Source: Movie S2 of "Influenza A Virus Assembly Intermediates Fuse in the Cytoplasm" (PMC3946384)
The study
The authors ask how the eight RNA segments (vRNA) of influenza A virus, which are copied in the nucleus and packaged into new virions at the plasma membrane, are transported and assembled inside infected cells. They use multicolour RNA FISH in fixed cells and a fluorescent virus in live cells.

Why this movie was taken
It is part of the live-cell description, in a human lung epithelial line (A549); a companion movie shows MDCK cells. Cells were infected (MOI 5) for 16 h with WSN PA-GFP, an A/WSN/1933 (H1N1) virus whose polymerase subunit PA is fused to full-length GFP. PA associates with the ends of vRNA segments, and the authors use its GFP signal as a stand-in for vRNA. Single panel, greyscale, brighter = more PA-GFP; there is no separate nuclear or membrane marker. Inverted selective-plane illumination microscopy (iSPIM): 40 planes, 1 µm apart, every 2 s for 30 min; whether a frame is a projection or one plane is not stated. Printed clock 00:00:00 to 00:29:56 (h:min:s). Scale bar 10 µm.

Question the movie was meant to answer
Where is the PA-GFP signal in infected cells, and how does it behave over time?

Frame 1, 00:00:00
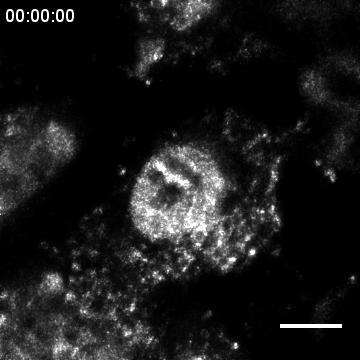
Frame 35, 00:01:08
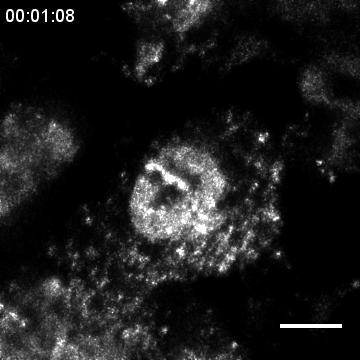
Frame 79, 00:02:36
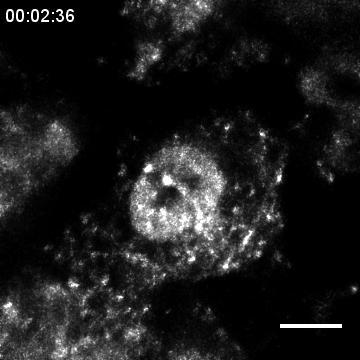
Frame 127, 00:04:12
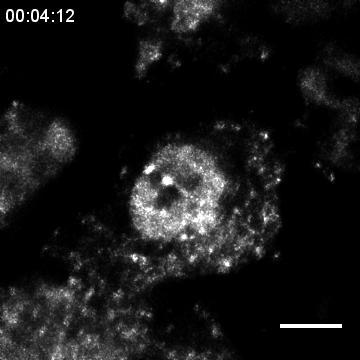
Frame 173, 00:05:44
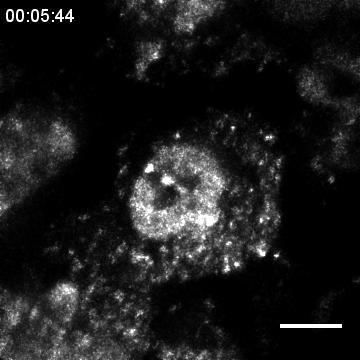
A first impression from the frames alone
A PA-GFP-rich line in the nucleus breaks into spots, refills and slides sideways. Frames: a band about 7 µm long becomes two compact spots by 00:02:24. It is a line again at about 00:11-00:14:40, half a line at 00:15-00:22, scattered spots at 00:25:28, and a thin line at a new place at 00:27-00:29. The nuclear outline hardly changes. Known: influenza polymerase is usually described as diffuse in the nucleoplasm and reduced in nucleoli, and the background predicts no such line. Inference: it may be a nuclear-envelope fold holding cytoplasmic carriers, a PA-rich layer between nucleoli, or a deformable PA/vRNP assembly. The fold reading would bring cytoplasmic vRNP carriers deep into the nuclear volume, close to export sites. The sideways movement is clearer than the identity, and only one cell shows it.

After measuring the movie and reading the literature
A sliding viral-polymerase line in one infected nucleus
In one flu-infected human lung cell, a bright line of viral polymerase within the outline of the nucleus slid sideways by about three micrometres, turned into two spots beside a dark pocket, looked like a line again when it slid back, and finally faded, while the nucleus itself hardly moved.

Count first: one A549 nucleus. The tests that would name the structure (depth views, envelope and nucleolar markers, uninfected or PA-GFP-alone cells) cannot be run on these files. The identity is therefore open, and nothing here shows that infection causes it.

What is seen is solid. A line about 7 µm long, brighter than the nucleoplasm (235-248, clipped, against 131-165), runs inward from the upper-left margin. By 2-3 min it has slid about 1 µm toward two dark pockets and become two spots flanking the smaller one. At 11 min it slides back and is a line again, matching its first image at 0.90 against 0.2-0.3 for the two-spot state. At 15 min it jumps about 1 µm the other way, shortens, creeps on and is lost at 24 min. The faint later line at 27-29 min is below nucleoplasm level and is not confirmed.

Two measurements sharpen this. A dark channel follows the line at 1.61 +/- 0.22 µm (r = 0.98, 24 blocks, limited search window), and bright material never lies over either pocket core. Pockets, nuclear outline and neighbouring cells do not jump with the line, so stage drift and focus are unlikely.

'Breaks' and 'refills' say too much. A fifth to a third of bright pixels are clipped, so conservation cannot be tested; a sheet that shifts and is blocked by pockets would look the same.

I favour a mobile nuclear fold with PA-rich contents (50%), mainly for the straightness and the accompanying channel. Against it, clumps on the line persist longer than cytoplasmic ones in one of two periods only (0.70 vs 0.06-0.56; the other period 0.47 vs 0.18-0.52), PA-GFP is not enriched at the rim in Fig 4C, and WSN left lamin A/C looking like mock in another A549 study. An intranuclear assembly (30%) and overlying foci in projection (15%) remain.

It was not seen in the two MDCK movies by eye, but a simple detector also marks irregular elongated patches in 16 of 17 S1 windows, so that negative is weak.

The paper calls nuclear signal diffuse and tracks cytoplasmic foci; five main figures and four supplements, including both A549 tracking results, do not show the line. Nuclear folds are known, including in virus-infected cells, and the review cites an old influenza EM study. What is left as new is one live, sliding PA-GFP-rich strip.

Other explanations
1. Deformable intranuclear PA/vRNP-rich assembly squeezed between pockets, about 30%. For: absence from both pocket cores, spots beside the small pocket, clump persistence in one of two periods, a persistent bright body in the MDCK nucleus. Against: very straight, with a dark channel that follows it; clipping prevents a conservation test.
2. PA-GFP foci along a filament or surface wrinkle above or below the nucleus, seen in projection, about 15%. For: the paper made maximum projections of deconvolved stacks; the projection type of this movie is not stated. Against: bright material is never seen over the pocket cores, though it may simply not have lain there.
3. Stage or focus drift, rigid rotation of the nucleus, under 5%. Against: pockets stay, and neither the rest of the nucleus nor the other regions switch with the line. A tilt of the sheet alone within the nucleus is not excluded and would be a form of reading 1 or the fold.
4. Plain nucleoplasm between nucleoli, under 5%. Against: smoothed line 235-248 (clipped) vs 131-165 in nucleoplasm.

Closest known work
Nearest: PMC9243388 (opened; passages): review of nuclear folds and invaginations, described as dynamic, often near nucleoli and increased by some viruses; it cites an influenza EM study in BHK-21 cells (Anisimová 1973, not read) among works on nuclear lobulation and inner-membrane invaginations. So envelope folding in influenza infection is not new. What is left: a PA-GFP-rich strip that slides live between fixed pockets, with a dark channel, in one nucleus.
PMC2771073 (opened): FRAP of GFP-tagged polymerase in 293T nuclei, part static in the full complex; transfection, no lines in the passages read.
PMC7072679 (opened): H9N2 alters lamin A/C in A549, but WSN looked like mock, which speaks against a WSN-caused envelope change.
PMC12286409 (opened): WSN remodels perinuclear ER sheets in A549; no nuclear fold in passages read.
PMC4792379 (opened): live vRNP imaging; word search gave no match, uninformative.
PMC13650492, PMC6946661 (abstracts only): nuclear wrinkles in uninfected epithelial cells; light-sheet of vRNA and Rab11A.

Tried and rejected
Global drift, splice or focus change: no shared jump, even frame correlations apart from frame 601.
Frame 601 as a depth probe: mean projection or undeconvolved frame, undecided.
Mass conservation: clipped pixels; the first excess measure was dropped because its control region also rose (0 to 67 px) as the reference dimmed.
Two-dimensional texture persistence (0.74-0.83 vs 0.23-0.46 at 2 min): dominated by fixed pockets; replaced by one-dimensional profiles, which give a weaker and inconsistent contrast.
Automatic line detector as a negative control in S1: came out against a clean negative, since it also marks irregular patches there; its distance-to-outline column is unusable because the mask failed.
Left-hand cell: a spot that lengthens to a bar near 14:40 and shortens; not shown to be nuclear, not counted.

